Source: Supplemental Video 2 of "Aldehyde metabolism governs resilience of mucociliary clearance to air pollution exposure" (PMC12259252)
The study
The authors expose mice to air-pollution particles, or to naphthalene as a model of oxidative airway injury, and test what the aldehyde dehydrogenase ALDH1A1 does in the airway, using mice that lack it.

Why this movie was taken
It is part of an ex vivo test of mucociliary transport. Isolated tracheas were opened, laid luminal surface up, and covered with a drop of 0.5 µm fluorescent beads (red dots on black); cells and cilia are not labelled. Four panels, left to right: untreated Aldh1a1+/- (control), untreated Aldh1a1-/-, naphthalene Aldh1a1+/+ (control), naphthalene Aldh1a1-/-. Naphthalene mice had two injections (200 mg/kg) two weeks apart and were examined two weeks after the second. Confocal time-lapse; the methods give 136 ms intervals and a 258 x 64 µm recorded area. The printed clock runs from 00:00:00:00 to 00:00:01:18; its last field may count video frames, so real elapsed time is unsure. Printed scale bar 10 µm.

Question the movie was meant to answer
How do beads move over the tracheal surface in each panel, in direction, straightness and agreement between beads, and does this differ with genotype or naphthalene exposure?

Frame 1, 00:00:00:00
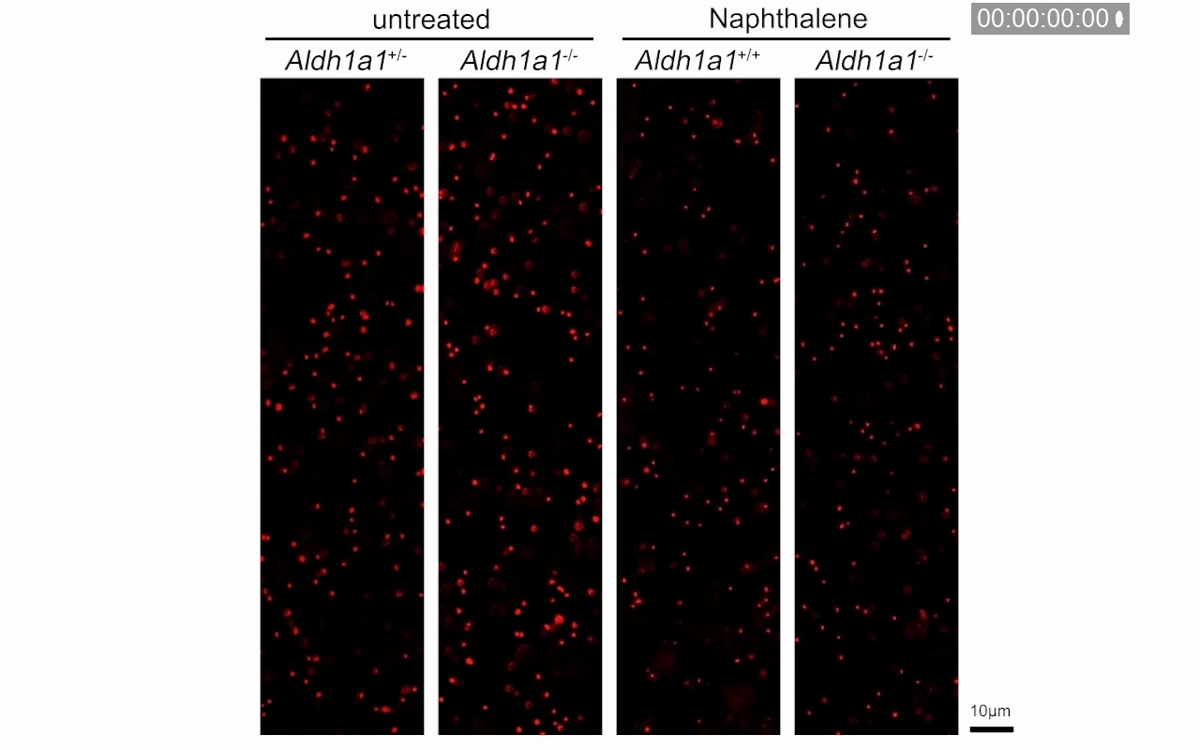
The beads sit in fluid over living tracheal epithelium, where unlabelled multiciliated cells stand among secretory cells, with basal cells beneath as progenitors. In a healthy trachea, each ciliated cell beats its cilia many times per second with a stronger stroke in one direction. Planar polarity aligns those strokes across neighbouring cells, so they drive fluid and mucus toward the larynx. The beads therefore report the net flow produced by many cells, not individual beats, which 136 ms sampling would be too slow to follow.

ALDH1A1 oxidises reactive aldehydes, including lipid-peroxidation products, and converts retinal to retinoic acid, a signal that supports mucociliary differentiation. Naphthalene is known to be activated by CYP enzymes in club cells and to kill them, forcing repair. The naphthalene panels thus probably test an epithelium two weeks into recovery, while the untreated pair asks whether transport needs the enzyme without injury.

At clock zero, beads are scattered throughout all four panels, so every surface has tracer ready to be carried. Sharp dots mixed with dim, ring-like ones suggest beads at several depths, perhaps at different distances from the cilia. Bead density varies modestly, which probably reflects loading and focus. One still frame cannot show direction, speed or coordination, so no genotype or injury effect on transport can be read yet.

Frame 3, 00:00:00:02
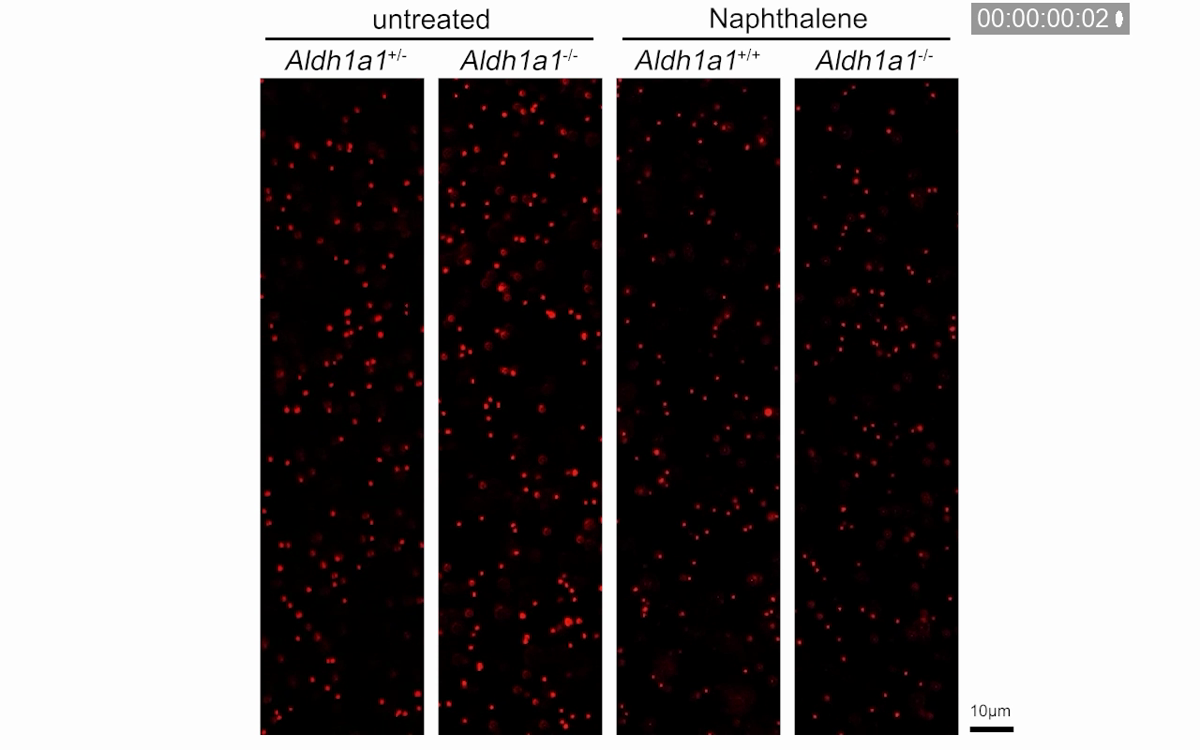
In the untreated Aldh1a1+/- trachea, a working ciliated epithelium is probably driving directed flow: neighbouring beads move together, mainly across the short axis of the field, by similar amounts in both recorded steps. A recognisable bead pair covers about an eighth of the panel width while keeping its spacing. Such agreement is expected when many cells beat with aligned power strokes, although bulk drift could also produce it.

The untreated Aldh1a1-/- surface carries beads the same way, but typically only a little over half as far. Transport therefore persists without the enzyme, perhaps with weaker ciliary drive. After naphthalene, control beads advance just as far as those, about a fifteenth of the panel width, on a steeper diagonal that leans further toward the long axis in the lower field; one bright bead moves mostly along that axis. Naphthalene Aldh1a1-/- beads shift only about a sixtieth of the width, yet about nine in ten share a side, and those in the upper third hardly move. That fits a weak net current on top of Brownian motion, perhaps beside a cilia-poor patch; loose trapping in mucus or slow bulk drift could also explain it. Two steps from one field per condition make this provisional.

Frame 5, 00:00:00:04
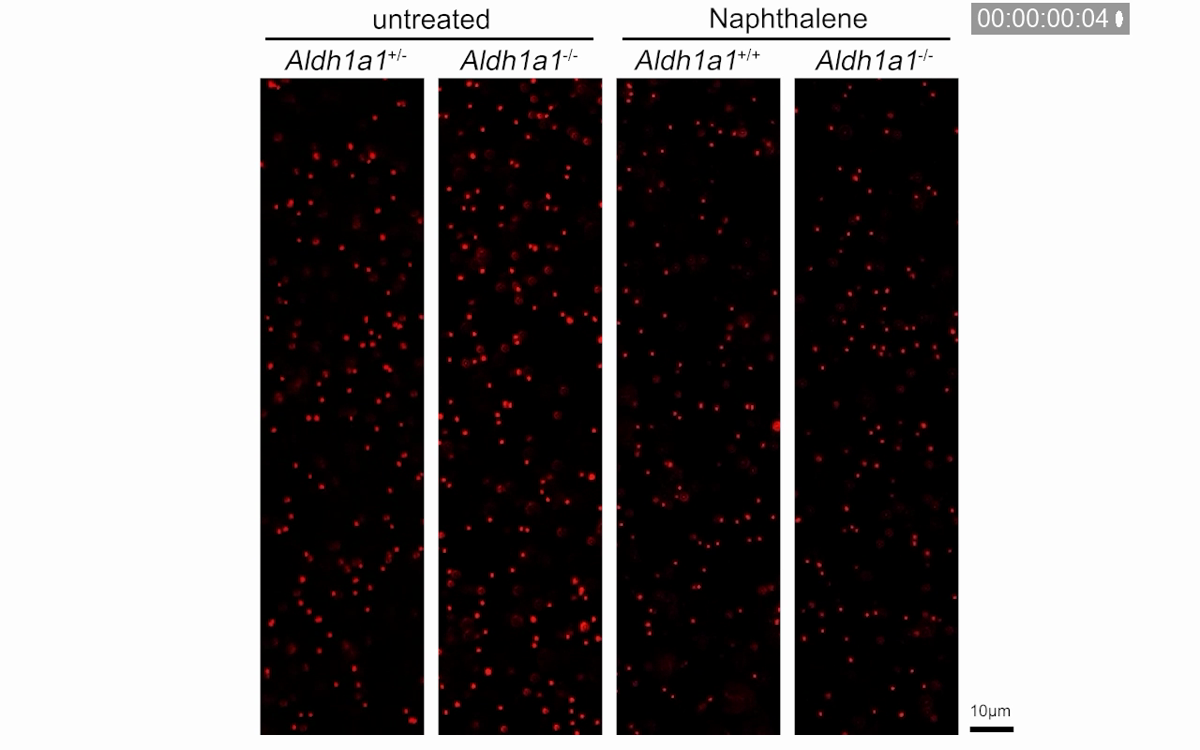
The untreated Aldh1a1+/- epithelium keeps driving coherent flow: the same bead pair advances another seventh of the panel width on nearly its earlier heading, still evenly spaced. In untreated Aldh1a1-/-, beads follow a similar heading and cover roughly two-thirds of that distance. Clearance thus seems intact without the enzyme, and the slower drift could reflect bead height or the region sampled.

Naphthalene-exposed control beads also advance about a twelfth of the panel width, and neighbours agree closely on direction. Their diagonal leans toward the short axis near the upper end and more toward the long axis in the lower field, so the flow is organised and gently curved. Its overall heading could simply reflect how the trachea was mounted.

Naphthalene Aldh1a1-/- beads creep only about a fiftieth of the width, nearly all toward the same side as before. All four panels take a short step and then one about four times longer, which points to playback timing, not ciliary pausing. Because the faint creep scales too, it looks like steady motion, from weak ciliary drive or slow bulk drift.

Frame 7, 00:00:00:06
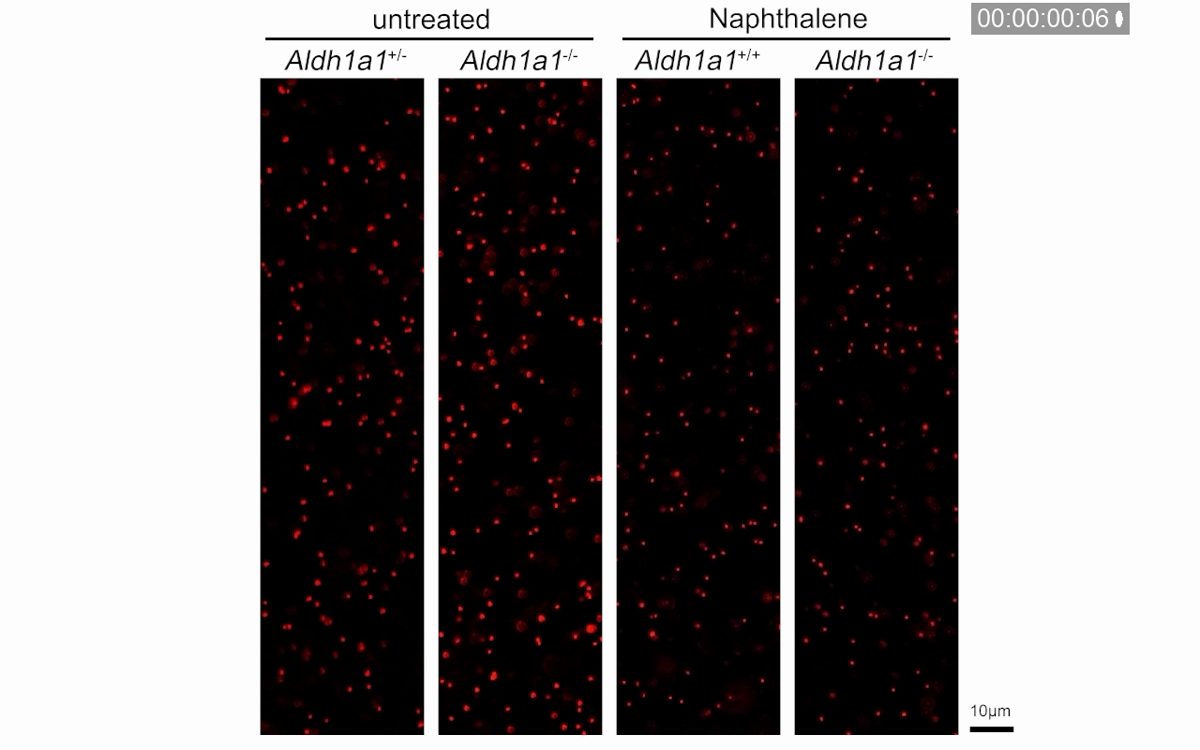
The untreated Aldh1a1+/- epithelium still carries beads as one stream: matched beads along the field each advance about a thirteenth of the panel width on the same heading. Two dim beads upstream of the tracked pair sharpen while the pair closes up, so beads probably also change height and drift through flow layers of slightly different speed.

In untreated Aldh1a1-/-, beads cover about two-thirds of that distance, only slightly less in the lower third, and the fastest single beads nearly reach the heterozygote's pace. Direction is shared throughout, so the lag is mild and fairly general, from somewhat weaker drive or a different sampled flow layer.

Naphthalene-exposed control beads all move together on a diagonal, at about the same pace as untreated Aldh1a1-/-. The uppermost are somewhat slower but still carried, so no stalled patch is evident. Naphthalene Aldh1a1-/- beads shift only about a hundredth of the width; most below the upper third share a side, while those above barely move. Net drive is therefore very weak and uneven along the field. Steps shortened in all four panels, again suggesting playback timing.

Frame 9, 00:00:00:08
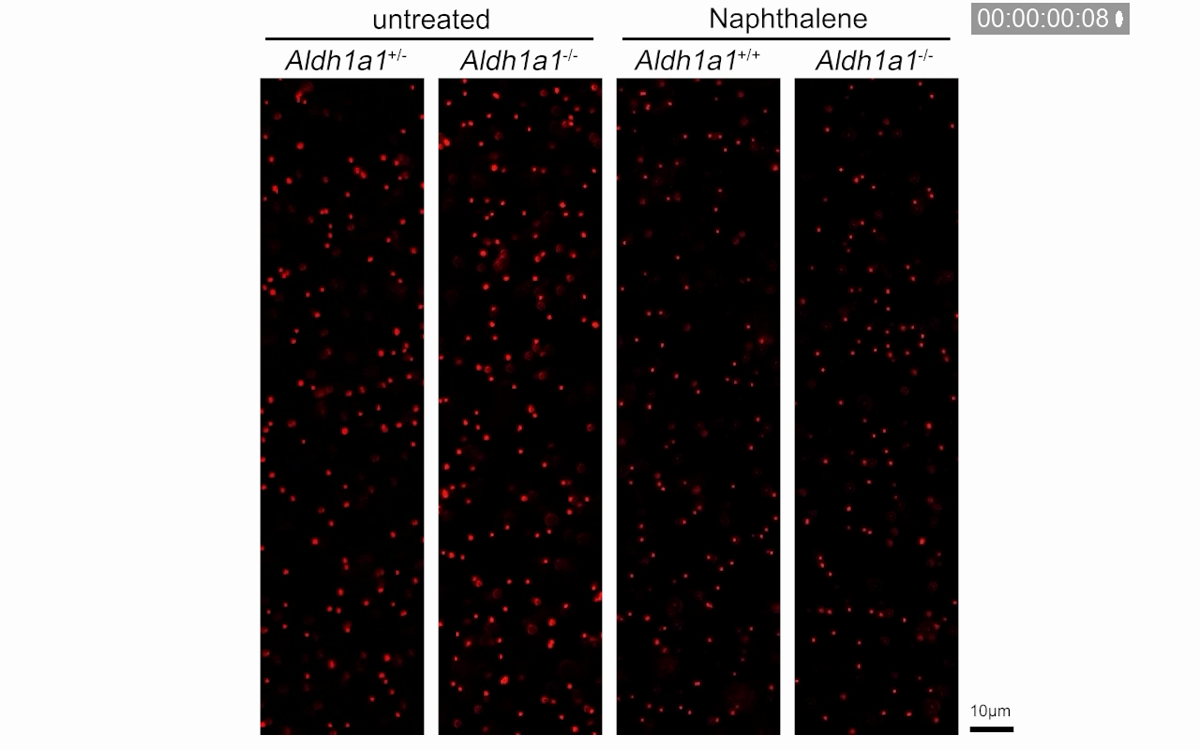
The untreated Aldh1a1+/- epithelium still drives one coherent stream: matched beads through the middle of the field each advance about an eighth of the panel width on the established heading. In untreated Aldh1a1-/-, beads in the upper and middle field cover about two-thirds of that distance and lower ones a little over half. The lag thus keeps a similar size from step to step, with a mild slope along the field, and probably reflects modestly weaker drive or bead height rather than chance.

Naphthalene-exposed control beads move together diagonally, fastest near mid-field and more slowly toward the upper end. That fits a graded current, perhaps because viscous fluid couples weakly ciliated areas to active neighbours, and shows no fully stalled patch.

Naphthalene Aldh1a1-/- beads keep almost the same arrangement, with only tiny shifts, mostly toward the same side and larger in the lower field than near the upper end. Net drive at this site therefore remains minimal, but beads alone cannot distinguish lost, misaligned or weakly beating cilia from mucus trapping.

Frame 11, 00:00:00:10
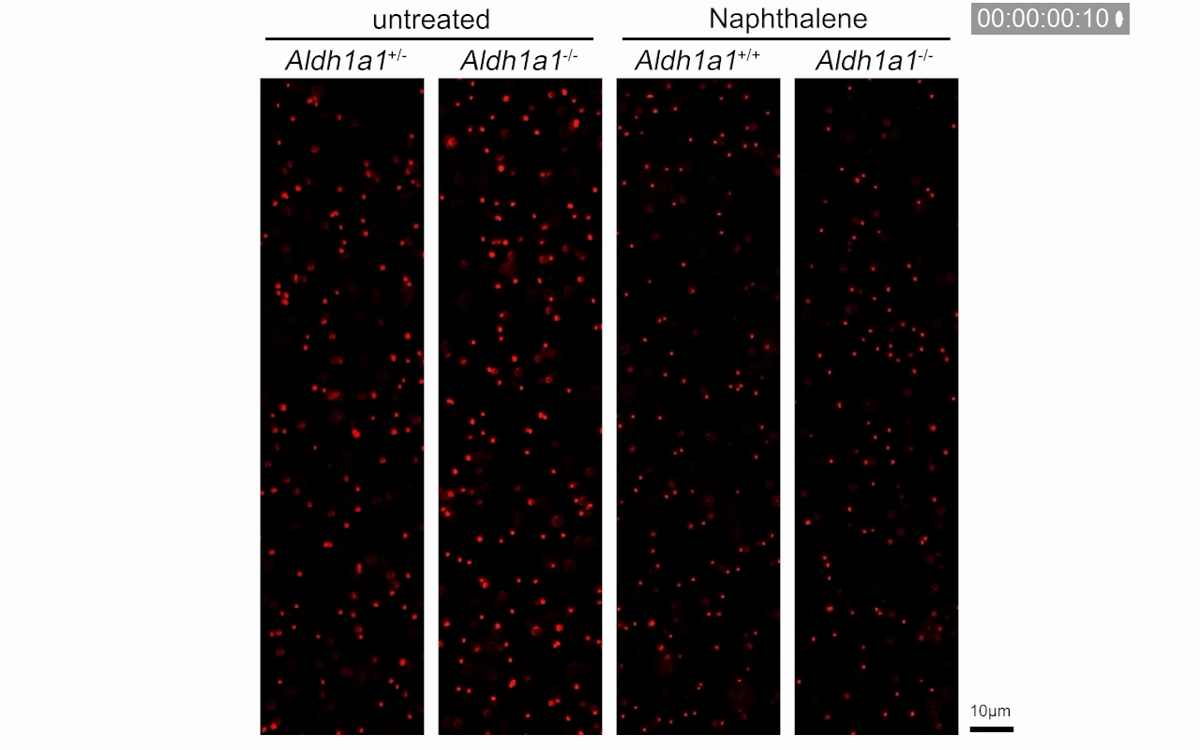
The untreated Aldh1a1+/- epithelium still drives one coherent stream: matched beads advance about a twelfth of the panel width on the established diagonal, keeping their relative spacing. In untreated Aldh1a1-/-, the flow remains just as organised, with a near-vertical file of beads moving across together, but most cover only about half to three-quarters of that distance.

After naphthalene, control beads share a diagonal weighted slightly toward the long axis and cover about three-fifths of the heterozygote's step, the same pace as untreated Aldh1a1-/-. Repaired epithelium here therefore still agrees on direction, with moderate transport.

Naphthalene Aldh1a1-/- beads shift by less than a fiftieth of the width, yet more than four in five share a side; the upper field contributes least. The random scatter between neighbours is about as large as the shared creep, so thermal motion and a weak net current probably act together. That scatter argues tentatively against tight mucus trapping, but loose tethering remains possible.

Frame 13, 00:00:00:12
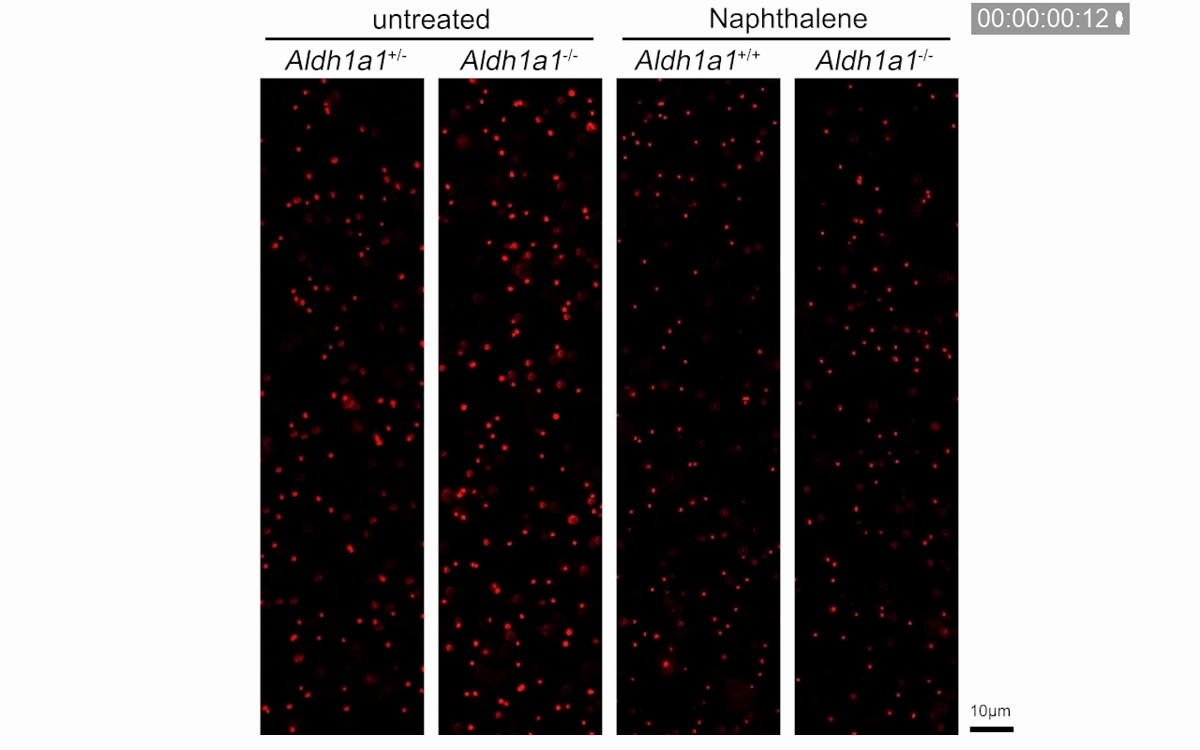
The untreated Aldh1a1+/- epithelium sustains one coherent stream: matched beads advance about a tenth to a seventh of the panel width on the same heading. Bright beads just below mid-field outrun a dim, blurred neighbour, so at least part of the speed spread probably reflects bead height.

Untreated Aldh1a1-/- tissue still transports beads in parallel, with the near-vertical file moving across together by roughly a fourteenth to a tenth of the width. The typical bead covers about three-fifths of the heterozygote's step, so the enzyme's loss has not disrupted direction, while any slowing here is modest and steady.

After naphthalene, control beads travel diagonally by about a tenth of the width, furthest near mid-field. All four panels lengthen their steps together, so this is playback timing rather than quickening cilia. The beads' agreement supports directed clearance persisting after repair.

Naphthalene Aldh1a1-/- beads creep by about a seventieth of the width, and nearly every matched bead shares the same side. A weak net current therefore persists, strongest in the lower field; slow bulk drift or loose mucus tethering remains possible, and the beads cannot show whether cilia are missing, misaligned or weak.

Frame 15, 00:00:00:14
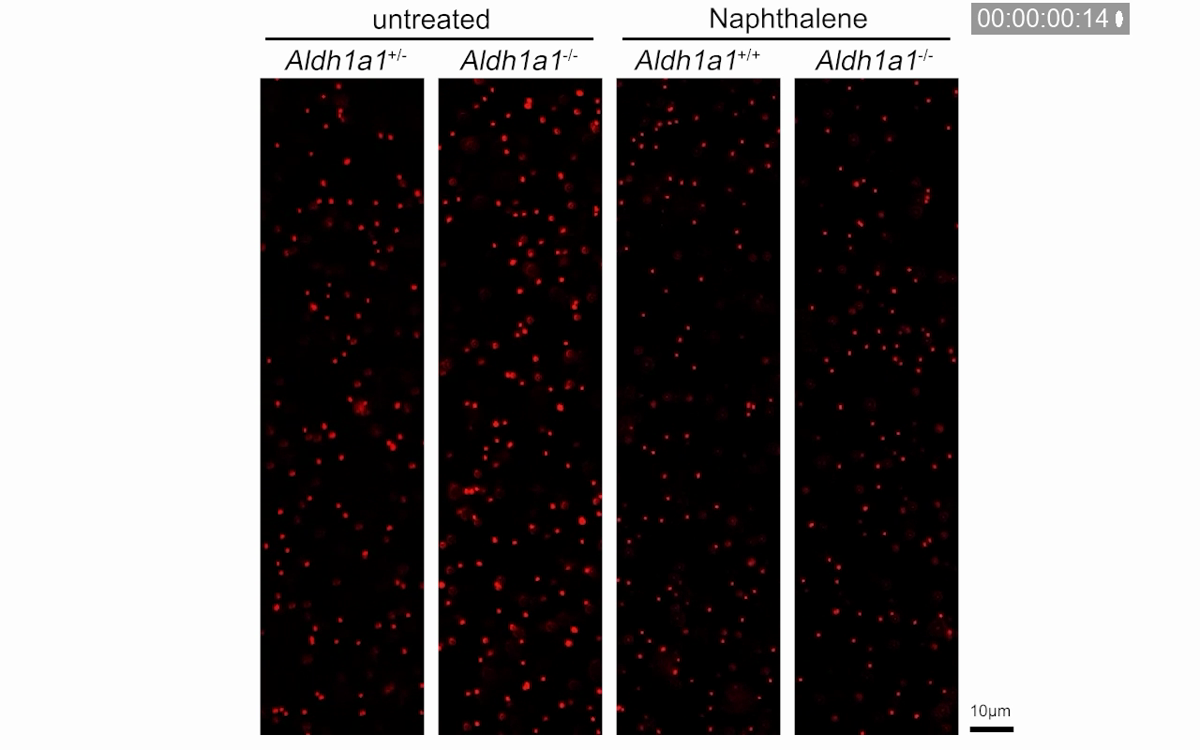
The untreated Aldh1a1+/- epithelium still propels its fluid as one stream: matched beads through the field each advance about a fifteenth to a ninth of the panel width on the established diagonal. Untreated Aldh1a1-/- tissue breaks its pattern: the whole field slows to about a fortieth to a fifteenth, and its shared heading swings by roughly a third of a right angle toward the upper end. Upper, middle and lower beads change together, by a similar amount, while the other panels do not. A small shift of the tissue or stage, subtracted from ongoing flow, fits this better than many ciliated cells changing their stroke at once, though a passing current remains possible.

Naphthalene-exposed control beads share one diagonal and cover about a fifteenth, roughly two-thirds of the heterozygote's step. The repaired epithelium here thus probably retains aligned ciliary drive, although different headings and regions limit comparison.

Naphthalene Aldh1a1-/- beads again creep by about a fiftieth, mostly toward the same side. Transport is nearly absent only where injury and enzyme loss coincide, suggesting a repair failure, but its cause remains unseen.

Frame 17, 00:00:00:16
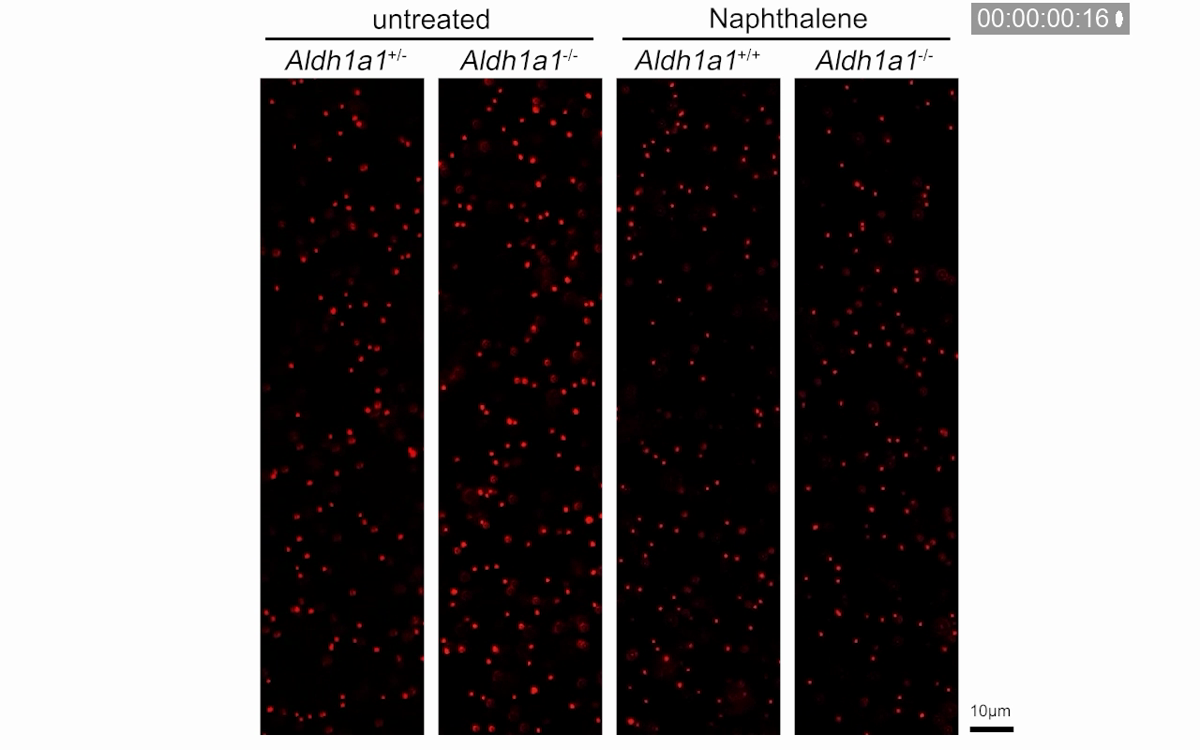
The untreated Aldh1a1+/- epithelium still drives one coherent stream, carrying matched beads about a tenth to an eighth of the panel width on the established heading. In untreated Aldh1a1-/-, the short first step is still slow and flattened across the whole field, then beads regain their usual diagonal and pace. They advance about a twentieth to a tenth of the width overall. This quick, field-wide recovery fits a brief movement of the specimen better than failing cilia.

Naphthalene-exposed control tissue still transports beads, but heading changes gradually along the field: upper beads run closer to the short axis, those near mid-field take an even diagonal and cover about an eleventh of the width, and the lowest run mainly along the long axis. This smooth turn suggests that neighbouring ciliated areas are coupled through the fluid, perhaps with slightly different beat axes.

Naphthalene Aldh1a1-/- beads keep nearly the same pattern, creeping slightly toward the usual side, so net flow remains minimal at this site, for reasons the beads cannot resolve.

